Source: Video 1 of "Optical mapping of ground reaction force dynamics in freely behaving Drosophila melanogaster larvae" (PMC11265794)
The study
The authors ask how soft-bodied animals without a rigid skeleton interact with the ground when they crawl. They combine close-up filming of the body surface of Drosophila larvae with optical measurements of the forces the larvae exert on a soft substrate.

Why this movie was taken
It belongs to the first, purely visual part of the work; no force is measured here. A wild-type (Canton S) third-instar larva is confined in a glass Pasteur pipette pre-filled with soft 0.1% agarose, so that its body edge can be seen from the side where it meets the substrate. An attractive odour (ethyl butanoate) at the end of the pipette encourages forward crawling. Transmitted brightfield, greyscale, single panel, no fluorescent marker. Each segment carries a band of denticles (tiny cuticle projections in rows), separated by naked cuticle. The lower part of the frame is blank white. No clock or scale bar is visible in the frames supplied; the frame interval is not stated, and many frames are repeats.

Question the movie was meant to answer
How do the denticle-bearing and naked parts of the cuticle move relative to the substrate and to each other while the larva crawls?

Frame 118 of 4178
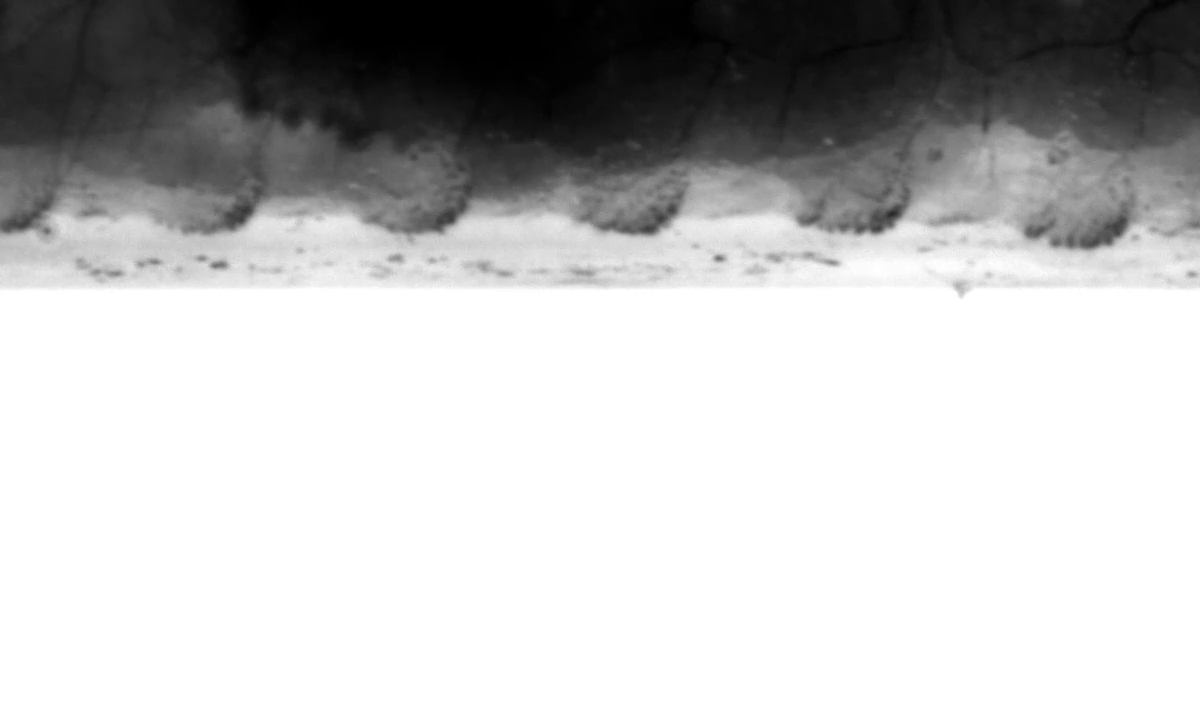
A third-instar larva crawls on a hydrostatic skeleton: body-wall muscles pull on a soft cuticle wrapped around pressurised haemolymph, with no rigid levers. In forward crawling, motor circuits in the ventral nerve cord are known to drive a contraction wave from tail to head, and each segment in turn shortens, lifts, advances and is set down. Every segment is therefore alternately an anchor and a moving part. The denticles, cuticle projections secreted by epidermal cells, are thought to supply grip, while the naked cuticle between bands can fold and stretch. The movie asks how these two surfaces move against the agarose and each other.

Six denticle bands are in view, each bulging toward the substrate as a rounded, toothed pad, with naked cuticle set back between them. Their spacing is nearly even, so no segment is strongly shortened and no wave is obviously passing through this stretch; the larva is probably between waves, though one frame cannot show whether it is still. The pads reach similar depths, one at the end of the row slightly deeper, consistent with most being planted. Inside, dark branching threads are probably tracheae, and the opaque mass probably gut. Head direction cannot yet be read.

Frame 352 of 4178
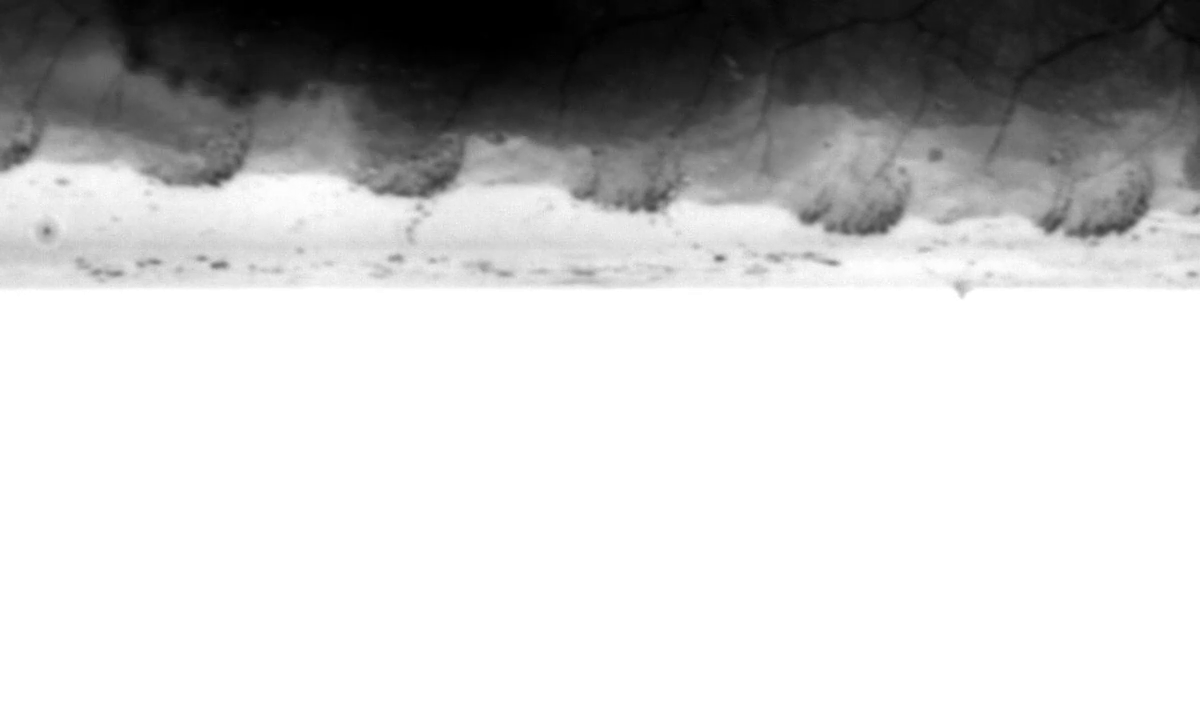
The larva has sent a contraction wave along this stretch, and the head end can now be inferred. After a quiet start, the whole row of denticle bands slid tailward together by about half a segment, at nearly even spacing, while the bands farther back rose. Only then did segments at one end crowd together, and the lifted, crowded zone swept toward the lobed end of the gut mass. If this is forward crawling, that end faces the head.

The early slide shows that planted bands are not fixed anchors. No segment in view had shortened when it began, so its cause probably lies out of view, in head segments extending or tail segments contracting. Just ahead of the crest, naked cuticle arched away from the agarose between pads that still hung low. At the crest the relief reversed: the pads were tucked into clefts and naked cuticle bulged between them, as expected if longitudinal muscles shorten the segment and the cuticle buckles.

Behind the crest the pads unfolded and came down. Spacing is even again, and each band has advanced by about one full segment, slide included. The headward bands remain raised, so re-extension precedes full lowering there. The gut's lobed front lagged: it stayed almost in place as the wall stepped past, then glided headward inside the planted segments.

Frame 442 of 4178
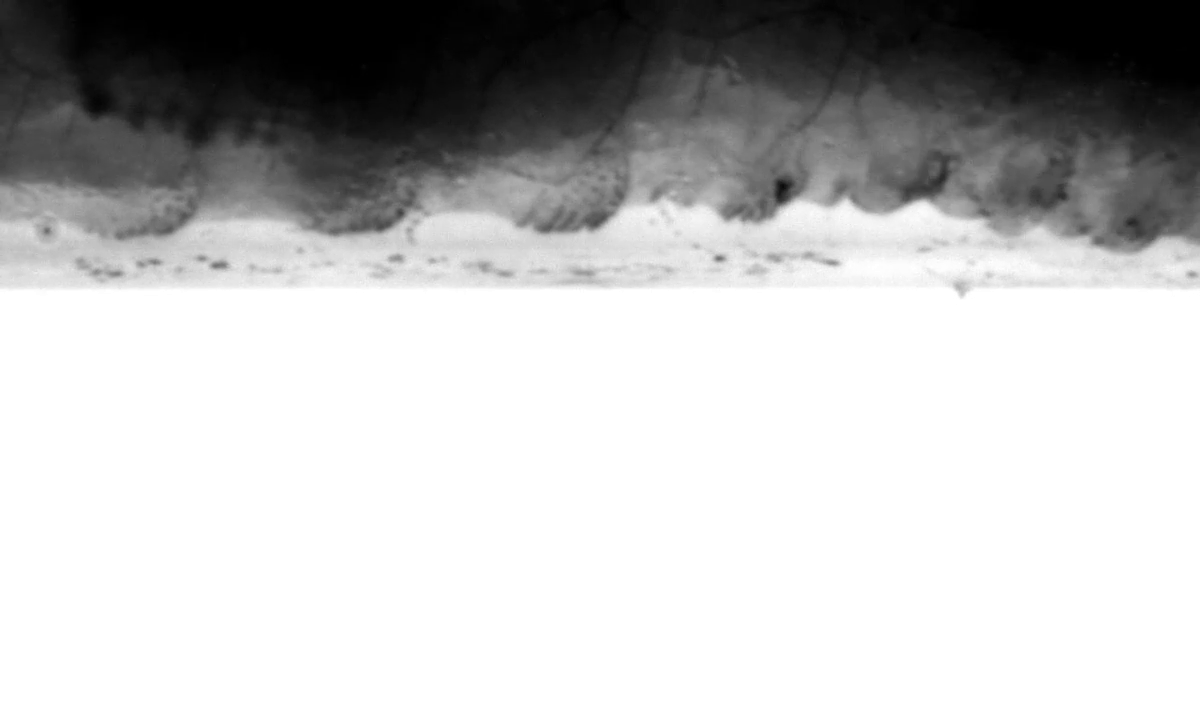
A second contraction wave is entering from the tail, in the same direction as the first, which supports reading this as repeated forward crawling. Before it, the gut's lobed front went on gliding headward by nearly half a segment while the denticle bands and the tracheae beside them stood still. The gut therefore slid inside the body wall rather than being carried by it, in line with the visceral pistoning known from other larval studies.

All the bands then began to slide tailward together, just as another dark part of the gut came forward from the tail. Only after this did the tailward segments shorten, the rearmost to less than half their resting spacing. Their pads compacted from the tailward edge and were drawn up into clefts, while the naked cuticle between them bulged out as low scallops. The rearmost pad remains low, so crowding and lifting are not strictly tied together.

Ahead of the wave, three bands kept their spacing while sliding about two thirds of a segment and sinking toward the substrate. Because the slide began before any visible shortening, pulling by the muscles behind can only be part of the cause; extension of head segments out of view may push the row back, with denticles slipping before they hold.

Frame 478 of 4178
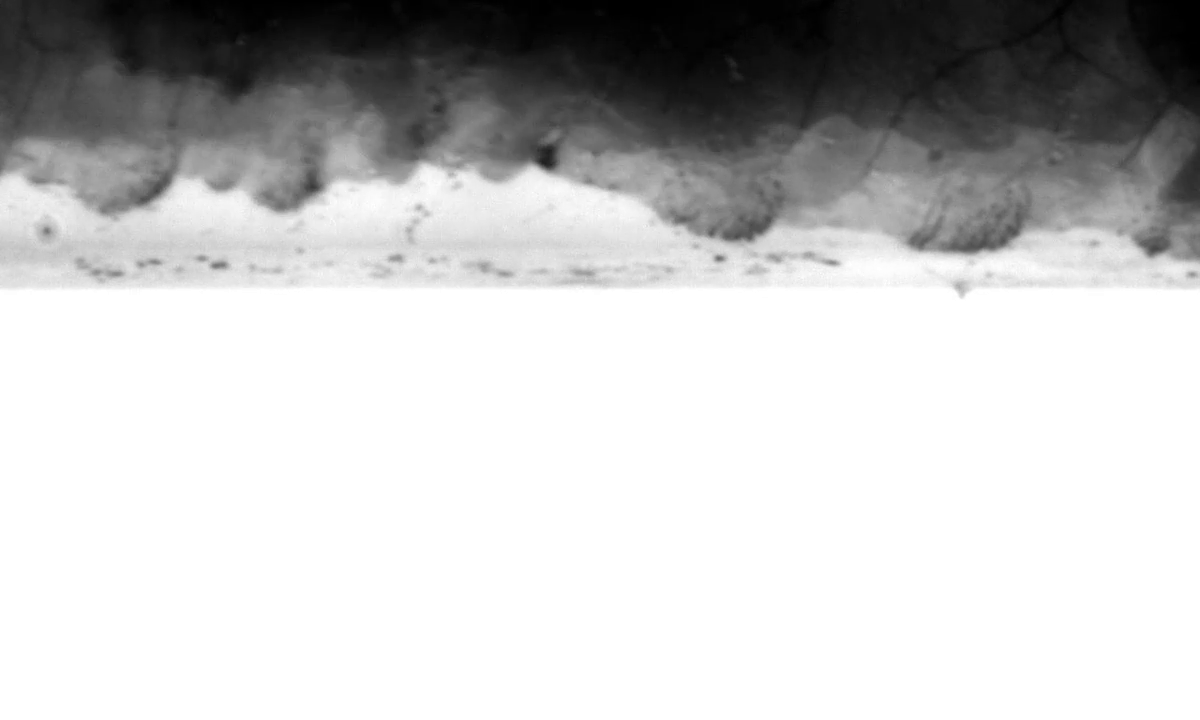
The contraction wave has moved about two segments headward, handing support back to the tailward segments as it goes. The rearmost bands, crowded before, separated to about resting distance or slightly more and settled low as broad, toothed pads, so these segments have re-extended and replanted. One raised pad stayed tucked up while it was carried headward by most of a resting spacing, then unfolded and came down: this is the step itself. Its tailward neighbour, once down, slipped back slightly, so denticles appear to need a little travel before they hold.

Ahead, a planted pad narrowed first, moved headward while still low, and only then lifted into a deep fold. Compaction before lifting suggests muscle shortening gathers the band and peels it off the agarose. The next two pads are now following, reversing their earlier tailward slip.

The gut's headward edge did not advance while these wall segments stepped; it drifted slightly tailward, so the wall moved forward past it. Gut and wall therefore take their forward movements at different times.

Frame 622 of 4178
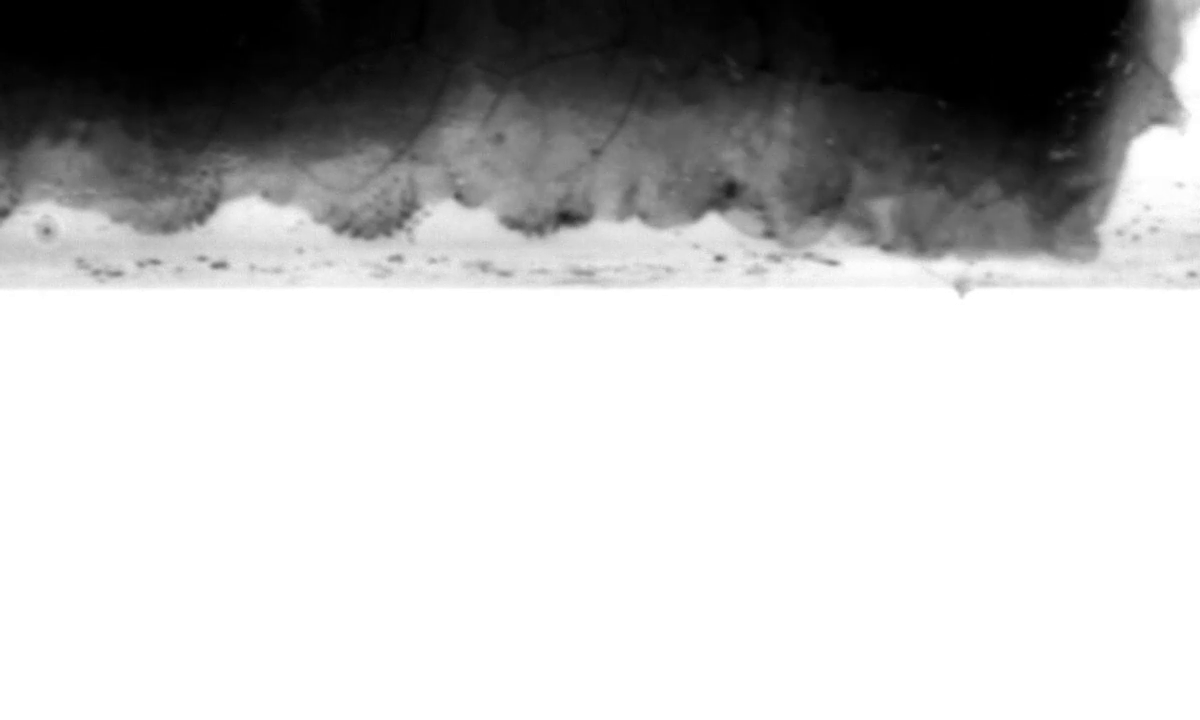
The larva completed its second wave and launched a third, and its rear end has now come into view. The blunt end shows no mouth hooks, and shortening begins next to it, so this is the tail and the head direction inferred earlier holds. Bands followed through the second wave gained only about half a segment, roughly half the gain of the first.

After the second wave the bands spread evenly and barely moved, while the gut's front glided headward inside them by nearly a full segment. The rear gut mass then surged headward just as the bands ahead slid tailward by about a third of a segment, taking the nearby tracheal branches with them. The body wall here thus moved against the gut. In other larval studies the gut shifts with the tail at stride onset, so the surge probably marks the tail contracting out of view.

Next, the rearmost visible pad compacted, darkened and drew inward, and shortening spread headward. In the shortened segments the denticles retreated into clefts while pale naked cuticle bulged below them toward the substrate. The tail's underside now lies low and flat, probably bearing load while the segments in front lift.

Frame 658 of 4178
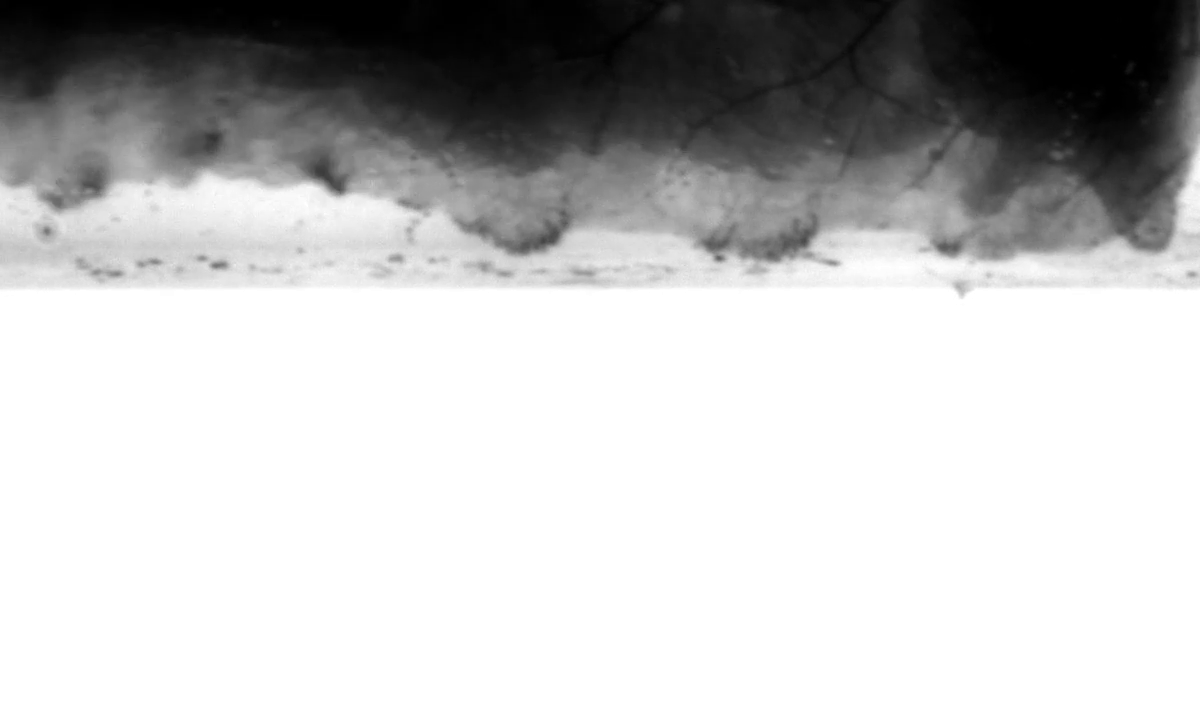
The larva is passing its third contraction wave toward the head and re-extending the segments behind it. Shortening has left the hindmost segments and now grips those farther forward, where denticle pads stand about half as far apart as those behind and are tucked into clefts, with naked cuticle bulging between them and the whole underside arched high off the substrate. Behind the crest, one lifted pad was carried headward while it descended and broadened. The pad behind it planted earlier, slipped back slightly, then held its place, supporting the idea that denticles need a little travel before they grip. Between these two pads the naked cuticle is now smooth and drawn out rather than folded.

The tail slid backward by roughly a third of the re-extended spacing while its underside stayed low, then nearly stopped, so it was a yielding anchor rather than a fixed one. Probably muscle relaxation, haemolymph pressure and cuticle recoil lengthen the rear segments, pushing the tail back until the denticles and compressed agarose resist. Without force measurements, contact alone cannot show how much load it carries.

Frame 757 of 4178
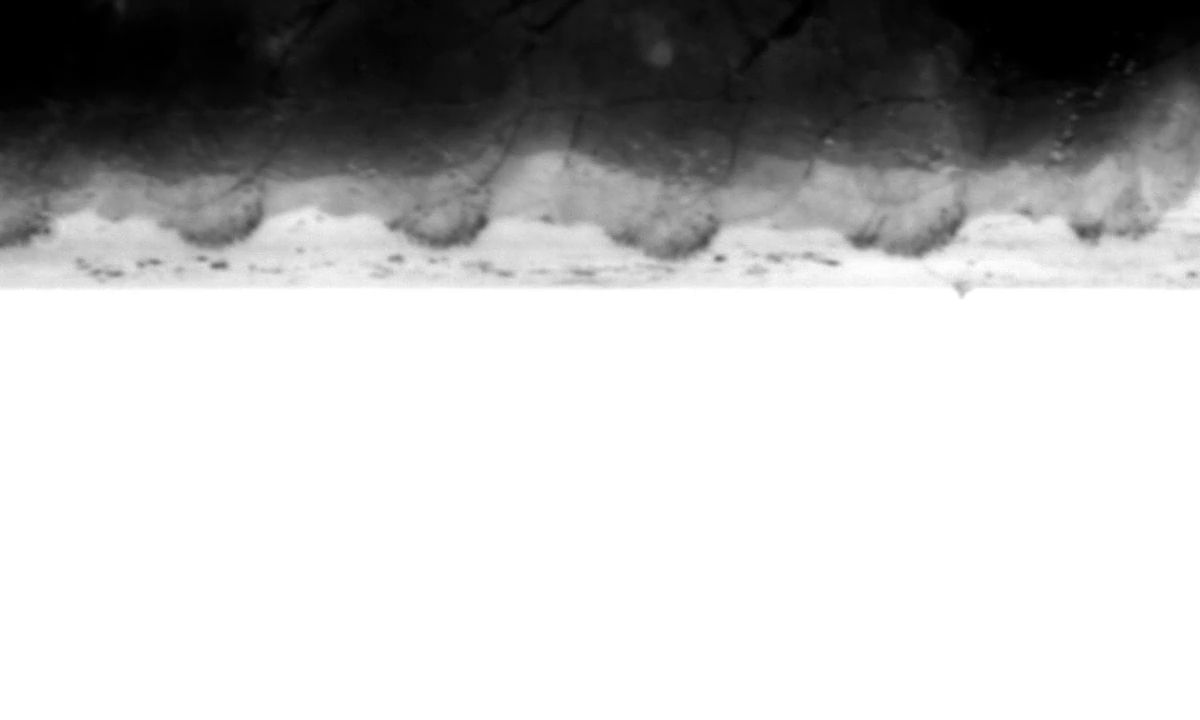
The larva has finished re-extending this stretch, lost much of its gain, and is probably starting a fourth wave. The two raised denticle pads moved headward as they unfolded, descended and broadened, and the naked cuticle between them smoothed out. Resting spacing was restored and the wall briefly stood almost still.

Then every visible band slid tailward together at nearly constant spacing, by more than half a segment, and the headward bands sank onto the agarose as the slide began. The tail tip slid out of view too, which argues against a pull from a shortening tail; more likely, head segments extending out of view pushed the body back. In other larvae, transverse muscles contract together along the abdomen between waves and have been proposed to drive head extension (PMC10409504), so they may act here. Planted denticles therefore do not guarantee grip, and the earlier idea that slight travel makes them hold now looks too simple.

Most recently, the rearmost visible pad slowed, compacted and rose slightly as the interval ahead of it shortened. Gut contents near the tail moved headward against the still-sliding wall, consistent with visceral pistoning at stride onset.

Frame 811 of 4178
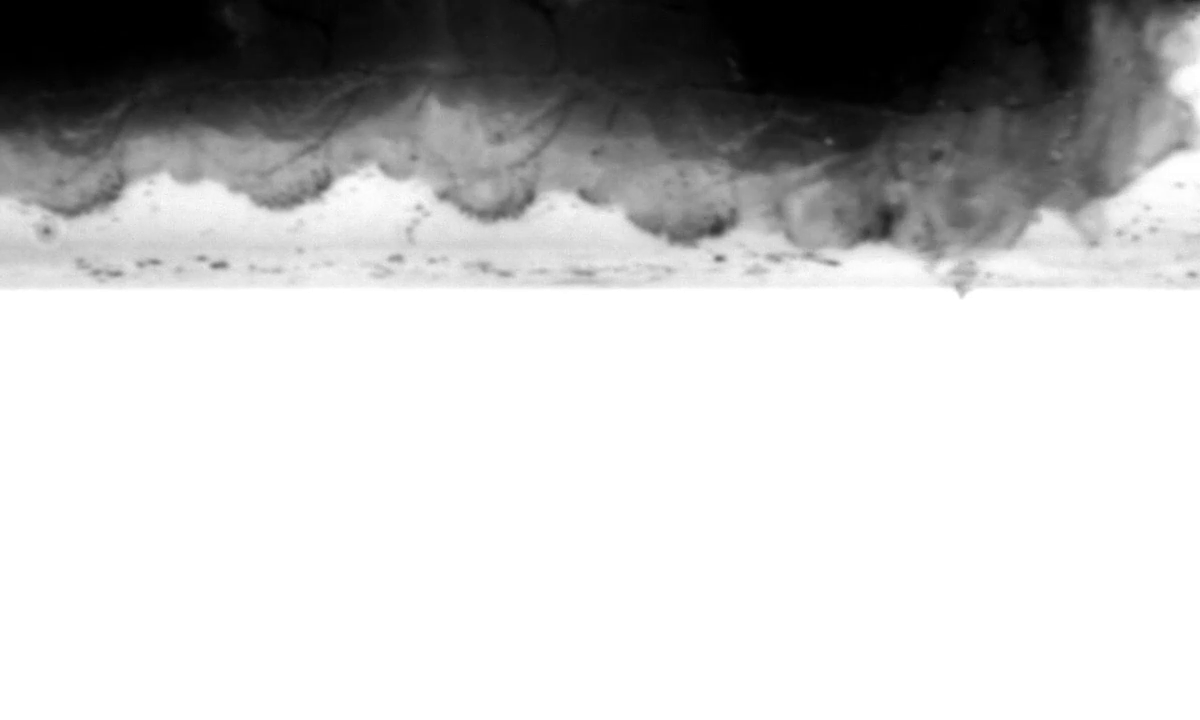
The larva is now clearly in its fourth contraction wave, confirming what was only probable before. The tail end came into view, paused, then drew farther headward as the rearmost two denticle bands closed to about half their resting spacing, with dark compacted denticles gathering at the pads' tailward edges and naked cuticle bulging between them. These segments stay low while they shorten.

The gut's dark mass moved headward by roughly a full segment, while most nearby bands moved much less. Here again gut and wall move separately, as expected for visceral pistoning.

The headward pads first rose off the substrate while keeping nearly normal spacing, then slid tailward late in the interval by only a tenth to a fifth of a segment. Shortening rear muscles probably pull on both ends, advancing the tail and dragging back the unshortened segments ahead, whose raised denticles now have little hold. In the second wave the pads ahead sank instead, so lifting does not require local shortening. Tilting of the whole body, perhaps by action nearer the head, could explain it.

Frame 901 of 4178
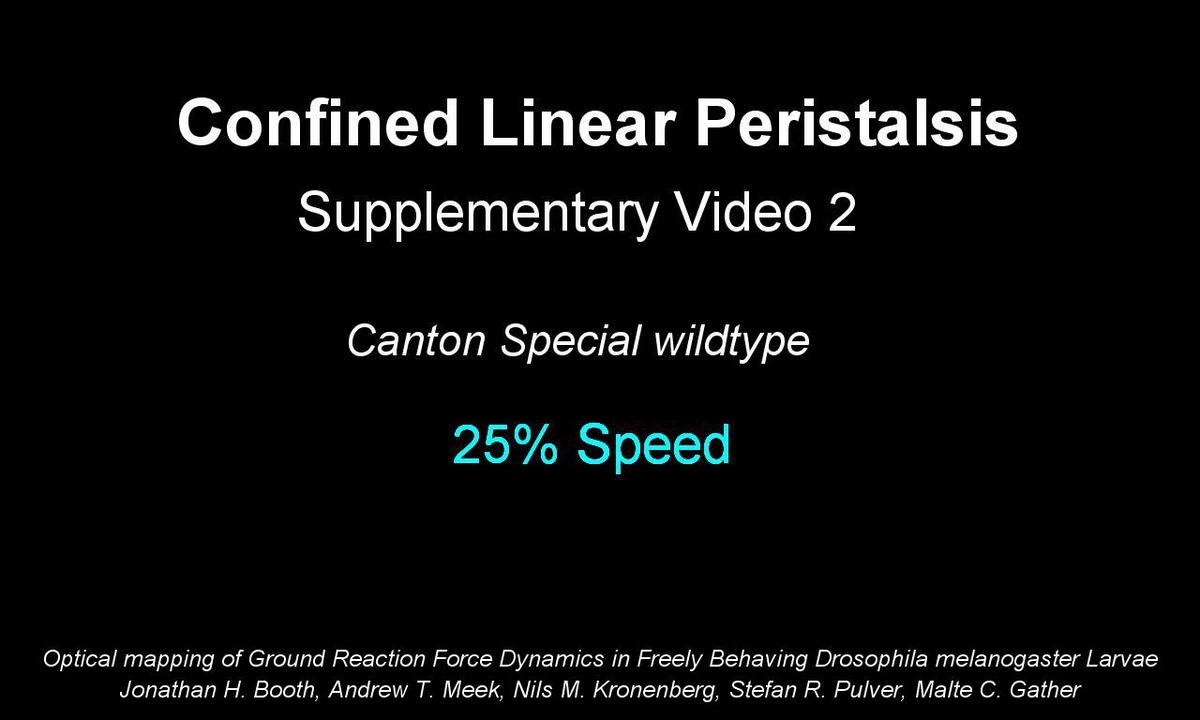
The larva carried its fourth wave away from the tail and headward out of view, and the recording then cut to a title card. The tail first drew about half a segment farther headward while the crowded denticle pads, folded into clefts between bulges of naked cuticle, formed a raised arch just ahead of it. Once the arch moved headward, the tail stayed low and slid backward, quickly at first and then nearly stopping. As in the third wave, the tail behaves as a yielding anchor, probably pushed back by re-extending segments until the denticles and agarose resist.

Behind the crest, the pads came down one after another at about resting spacing, with smooth naked cuticle stretched between them, and this stretch was almost still before the cut. The rearmost clearly planted pad held its place while its headward neighbour was lowered, so grip can be firm when the load is favourable. Measured from the rest before the backward slide, the bands gained only about half a segment. Tracheal branches became clear near the tail, probably because the opaque gut had thinned or shifted there.

The card announces wild-type peristalsis at 25% speed, so later motion must not be read as slower muscle activity, nor as a continuation of this wave.

